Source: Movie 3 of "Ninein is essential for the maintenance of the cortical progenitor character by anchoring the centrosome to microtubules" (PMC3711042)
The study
The authors knock down ninein by siRNA in embryonic rat neocortex and examine apical progenitors, elongated cells whose nuclei move along the apical-basal axis during the cell cycle (interkinetic nuclear migration).

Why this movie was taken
It is one of two knockdown examples, to be compared with a control siRNA movie. Rat embryos were electroporated in utero at E16.5 with an RFP construct and ninein siRNA (947 si); neocortex slices were then cultured and filmed by confocal microscopy (20x, merged z-stacks). Single greyscale panel: brightness is RFP, which fills the transfected cell. The yellow arrowhead marks the nucleus and the yellow arrows the apical process, so apical (toward the ventricular surface) is down. The grey bar below is not explained. Images were taken every 30 min; no clock or scale bar is visible in the frames supplied.

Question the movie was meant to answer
How do the cell body and nucleus behave over time in a progenitor with ninein knocked down?

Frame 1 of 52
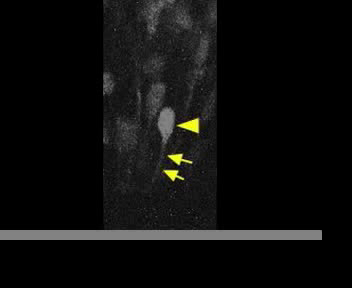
The marked cell is an apical progenitor of the embryonic rat cortex, a slender neuroepithelial cell that normally spans the wall from the ventricular surface toward the pia. In such cells the nucleus shuttles with the cell cycle: it moves basally in G1, replicates DNA away from the ventricle in S phase, returns apically in G2 and divides at the surface. In interphase the centrosome sits in the apical endfoot and microtubules run along the apical process, so dynein on the nuclear envelope can haul the nucleus toward it (PMC4999518). Ninein helps anchor microtubules at centrosomes, so its knockdown tests whether that track still supports nuclear travel.

Here the cell appears to be in interphase, its nucleus about one soma length short of the apical edge of the tissue. RFP fills an ovoid soma, swollen around the nucleus, that tapers into a thin apical process. The process can be followed, faintly, for about one soma length, almost to where the faint tissue signal falls to a darker level. That edge is probably near the ventricular surface, although neither the surface nor an endfoot is labelled. The elongated shape argues against mitosis, when the soma would be rounded, usually at the surface. No basal process is resolved, perhaps because it is too thin or dim. RFP does not report cell-cycle phase or ninein level, so this could be G1, S or G2, and one frame cannot show whether the nucleus is moving. Dimmer labelled neighbours lie around it and more basally.

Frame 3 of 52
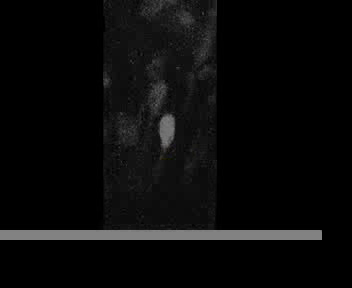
The progenitor has shifted its nucleus a short way toward the ventricle in one imaging step, about 30 minutes. The RFP-filled soma has advanced by about a fifth of its own length, both its basal edge and its apical taper moving. The dim cells just basal and beside it have barely shifted, so this is movement relative to the tissue rather than slice drift.

The soma also still tapers apically, as expected if the nucleus is being drawn into the narrow apical process. Dynein pulling along microtubules, as in G2, is the likeliest driver, but crowding by neighbouring nuclei could also push it this far, and the cell-cycle phase remains unknown. Knockdown therefore has not frozen the nucleus outright, though residual ninein may persist and a small step does not show the journey can be completed. The distal apical process is no longer clearly resolved; it was already near background, so this is not evidence of retraction.

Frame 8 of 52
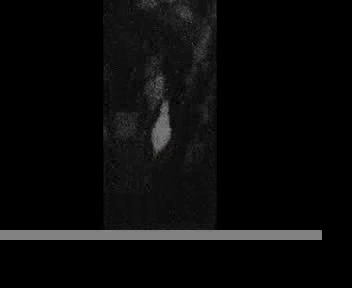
The progenitor has changed from an ovoid to a spindle, probably because its nucleus has edged further apically and drawn out a tapering tail of cytoplasm. The widest part of the RFP-filled soma, the best stand-in for the nucleus, lies only slightly nearer the ventricle, but the dim neighbours have shifted basally by about a quarter of a soma length. Relative to them the nucleus has gained roughly a third of a soma length apically in this half hour. A neck now extends basally where the cell had a blunt end.

The neck is probably the root of a basal process that was previously unresolved. Dynein pulling from the apical side would leave such a trailing taper, but the neck could also be a basal extension or the start of a shift in that direction. The body also looks larger: its projected area is nearly half as large again as in the previous image. Cytoplasm moving in from the processes, more of the cell entering the imaged depth, or real growth in volume could each explain that. The soma remains elongated, so there is no sign of mitotic rounding.

The image stays identical for several frames before this jump, so each time point is repeated and frame counts overstate elapsed time.

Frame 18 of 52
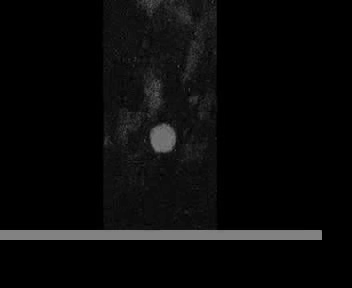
The progenitor has rounded up, most likely for mitosis, over two imaging steps, about an hour. The apical taper is drawn in first, leaving a broad soma with a short basal tail, and then the tail disappears too, so the RFP-filled body becomes a smooth, wider sphere. Its projected area stays the same and its apical edge does not advance, so this is mainly a change of shape rather than another nuclear step. In other dividing epithelia, cortical actomyosin tension and osmotic pressure drive such rounding. If this is mitosis, the earlier apical steps probably belonged to G2 migration, and knockdown has not blocked entry into division.

Detachment or early cell death could also round the cell; no blebs or fragments clearly come from it, but only a division would settle it. Any remaining processes may be too thin to see.

The rounded body now lies only about half its own diameter from the place where the faint tissue signal drops to the darker level. If that edge marks the ventricular surface, the cell has rounded close to the surface, and its taper may have vanished partly because little apical process was left to fill. The edge is diffuse, so contact with the surface can be neither shown nor excluded.

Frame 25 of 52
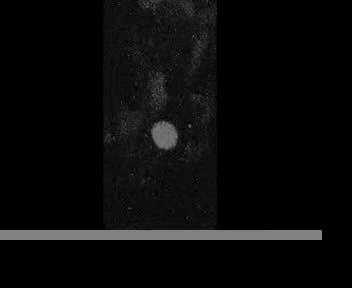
The progenitor stays rounded and has not divided: its RFP-filled body keeps about the same size, with no cleavage furrow, second cell or regrown process. Only one new image seems to arrive in this interval, so it probably adds about 30 minutes. Rodent cortical progenitors typically take roughly half an hour to an hour over mitosis, so a round cell at this next time point still fits prometaphase or metaphase. If the rounding persists much longer, mitotic arrest, detachment or a dying cell becomes more likely.

The body is now slightly oval on an oblique axis, which could reflect turning or early elongation, but RFP shows neither spindle nor chromosomes. Its centre moves only marginally basally, and the dim neighbours shift by a similar small amount, mostly sideways, so apical migration has not resumed. A tiny spot beside the cell might be a shed fragment or debris; the smooth outline gives no clear sign of blebbing.

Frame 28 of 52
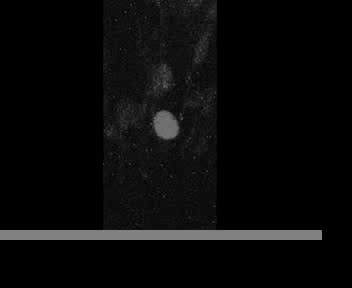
The progenitor remains a single rounded cell that has still not divided, and its apparent basal move is mostly carried by the tissue. Its RFP-filled body shifts basally by about a third of its length, but the dim neighbours beside and basal to it shift the same way by similar amounts. This is therefore better explained by slice drift or deformation than by the nucleus travelling on its own, and apical migration has not resumed.

The body is now a little more clearly oval along the same oblique axis, with no furrow or regrown process. That could be early anaphase elongation or the start of relaxation out of rounding. If this is one more 30-minute image, the cell has been round for about an hour, near the upper end of a normal progenitor mitosis, so delayed division or non-mitotic rounding is gaining weight. Knockdown might delay mitosis by disturbing spindle microtubules, but RFP cannot show this. The smooth, intact outline gives no clear sign of cell death.

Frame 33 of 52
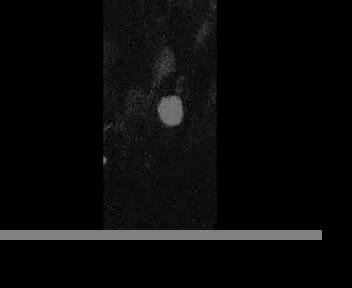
The progenitor still has not divided, and its nucleus has made no measurable journey of its own. The RFP-filled body lies about half its length more basally, but the dim neighbours basal to and beside it move the same way by nearly the same amount, so slice drift carries it.

The body turns its long axis closer to apical-basal and becomes blunter, with a flattened basal side but no furrow or second cell. If this is one more 30-minute image, the rounding has lasted about 1.5 hours, longer than a typical progenitor mitosis. Prolonged mitosis, perhaps from spindle defects, remains possible, but a stalled or detached interphase cell now looks at least as likely.

A faint finger lies just basal to one corner; it could be a regrowing basal process or a neighbour's process. No apical process is resolved, and the smooth edge shows no blebbing. A bright spot entering at the side, further apical, sits about where the faint tissue signal fades out, so it could lie at the ventricular surface or be loose debris. The cell body remains within one cell length of that fading edge.

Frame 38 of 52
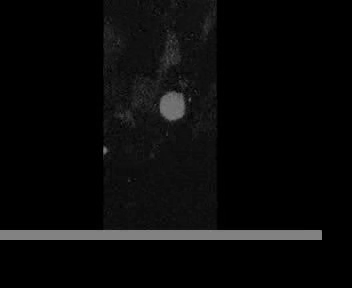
The progenitor still has not divided, but its cell body may have slipped slightly apically within the tissue. The whole field drifts basally: the dim neighbours and the spots further apical shift by roughly a third of the cell's length, while the RFP-filled body shifts by only about half as much. Because landmarks on both its basal and apical sides move further, simple stretching of the slice explains this poorly, although they may lie at other depths. The lag, about a fifth of a cell length, is small and could be passive displacement by neighbours as well as pulling on the nucleus.

The body is rounder again, with no furrow. With one more 30-minute image, rounding has lasted about two hours, which further favours mitotic delay or a stalled, detached cell over normal mitosis.

A hair-thin streak just apical to the cell could be a remnant of its apical process, but is close to noise. The basal finger has faded rather than extended, weakening the idea of a regrowing process. The outline remains intact, without blebbing.

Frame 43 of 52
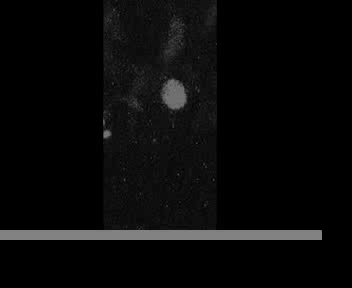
The progenitor remains one undivided rounded cell, but it may still hold a thin apical process, which would fit a stalled interphase cell better than a cell in surface mitosis. A hair-thin streak just apical to the soma appears again in the new image, now a little clearer. It moves basally roughly with the cell, lagging well behind the spots further apical, and lies near where the faint tissue signal fades. It is not visibly joined to the soma and could belong to a neighbour, but if it is the cell's own process, the soma has not reached the ventricular surface and complete detachment is less likely.

Tissue drift again explains most of the basal shift. The soma lags the neighbours and apical spots by only about a tenth to a fifth of its length, at best a weak apical displacement. It is slightly more oval, without a furrow or blebs. With one more 30-minute image, rounding has lasted about 2.5 hours, so a normal mitosis is now unlikely, although mitotic arrest remains possible. Failing microtubule-based pulling after ninein loss would fit, but RFP cannot show it.

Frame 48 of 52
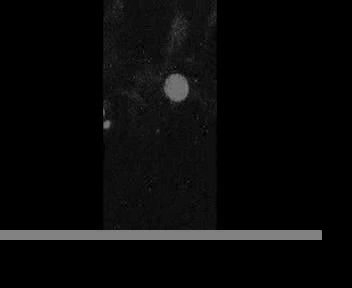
The progenitor stays a single rounded cell and its nucleus makes no net progress toward the ventricle. The RFP-filled body shifts basally by about a quarter of its length. The dim neighbours beside and basal to it shift by a similar or slightly smaller amount, while the spots further apical move more. This graded motion fits slice deformation carrying the cell, and it weakens my earlier suggestion of a slight apical slip.

The soma is slightly shorter and rounder, with a smooth edge and no furrow or blebs. If this is one more 30-minute image, rounding has lasted about three hours, so stalled interphase or mitotic arrest is likelier than normal division. The thin apical streak is no longer resolved, but faint background detail fades too, so the process could be lost or merely undetected. A faint strand basal to the cell appears to belong to a neighbour. Ninein loss could leave microtubules too poorly anchored to pull the nucleus, but poor slice health could also stall it.

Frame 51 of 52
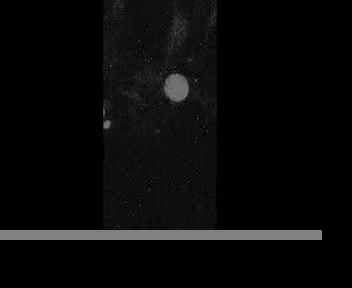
The progenitor does not visibly change: it is still one smooth, rounded, undivided cell, with no furrow, blebs or resolved apical process. Its RFP-filled body and the landmarks around it keep exactly the same positions, so this is most likely the same time point repeated. It therefore adds nothing to the roughly three hours of rounding and is not fresh evidence of a stall.

With the movie nearly over, this cell has made small apical steps as a tapered cell, then rounded up, with no clear apical progress of its own afterwards and no division seen. It ends about half a cell length from where the faint tissue signal fades. That fits a nucleus that starts apical migration but stalls before completing it, perhaps because ninein loss leaves microtubules poorly anchored at the apical centrosome for dynein-driven pulling. Because the surface is unlabelled, it also fits a cell that rounded near the ventricle and then failed to divide. Mitotic arrest, detachment or poor slice health remain possible. RFP cannot separate these, and only comparison with control siRNA cells can tie the failure to ninein.

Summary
Apical progenitors move their nuclei with the cell cycle. In G2, dynein hauls the nucleus apically along microtubules from the endfoot centrosome (PMC4999518), where ninein helps anchor them. Frames repeat, so the movie holds 11 images, 30 minutes apart, spanning about five hours.

At 0 h the RFP-filled progenitor was ovoid, with an apical process reaching almost to where the faint tissue signal fades, probably near the ventricular surface. Over the first hour its soma stepped apically, became spindle-shaped and grew in projected area, while nearby cells barely moved or shifted slightly basally. It had lost its apical taper by 1.5 h and its basal tail by 2 h (frame 18), when it was round. It then stayed round to oval and undivided for three more hours. It shifted basally by nearly two soma lengths, mostly alongside its surroundings, which suggests slice drift or deformation carried it. Only a faint, unconnected streak (frames 38 and 43) hinted at a persisting process. The cell therefore began apical movement but showed no clear sustained progress.

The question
This movie answers partly. In this knockdown cell the nucleus, inferred from the soma, gains about half a soma length apically relative to its neighbours (frames 1 to 18), most of it in the first hour; then the round cell shows no clear advance of its own (frames 18 to 51). Its basal displacement is not good evidence of active basal migration, because the tissue moves too; neighbours differ, so a small movement could be hidden. In the control siRNA movie, the soma travels well over one soma length relative to its surroundings in about 3.5 h and reaches the level of its endfoot. It looks round in two successive images, then becomes elongated and two-lobed, as after division. In the other knockdown movie the soma also stays near its starting level. The contrast fits impaired apical migration, but one control and two knockdown cells cannot prove it. RFP marks neither DNA, centrosome nor ventricular surface, so a migration stall cannot be separated from mitotic arrest near the surface, or sickness.

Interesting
First, the progenitor stays round for at least three hours without dividing, against about an hour or less for the control cell. This could be spindle-checkpoint arrest or a detached interphase cell; I am confident of the rounding, not its cause. In rat progenitors lacking NDE1, nuclei start apical migration, stop about 10 μm short and never enter mitosis (PMC4999518). Live histone and centrosome markers, with phospho-histone H3 staining, would show whether this cell is similar.

Second, the soma's projected area rises by almost half between frames 3 and 8, before rounding, and then stays nearly constant as the cell rounds. Cytoplasm drawn from the processes, a change of depth or osmotic swelling could contribute. Confidence in real growth is low, since depth is lost in the merged stack and display saturation may enlarge the cell. Unsaturated three-dimensional volume measurements plus a death reporter would test this.

Third, the apical taper disappears before the basal tail. The soma may simply have filled a shortened apical process, or weakened apical microtubules or adhesion let it withdraw; progenitors that divide basally normally retract theirs before mitosis (PMC2398773). I am moderately sure of the order, but not that the process was lost. A bright membrane marker with labelled microtubules and ZO-1 would show it, and siRNA-resistant ninein should rescue a specific effect.

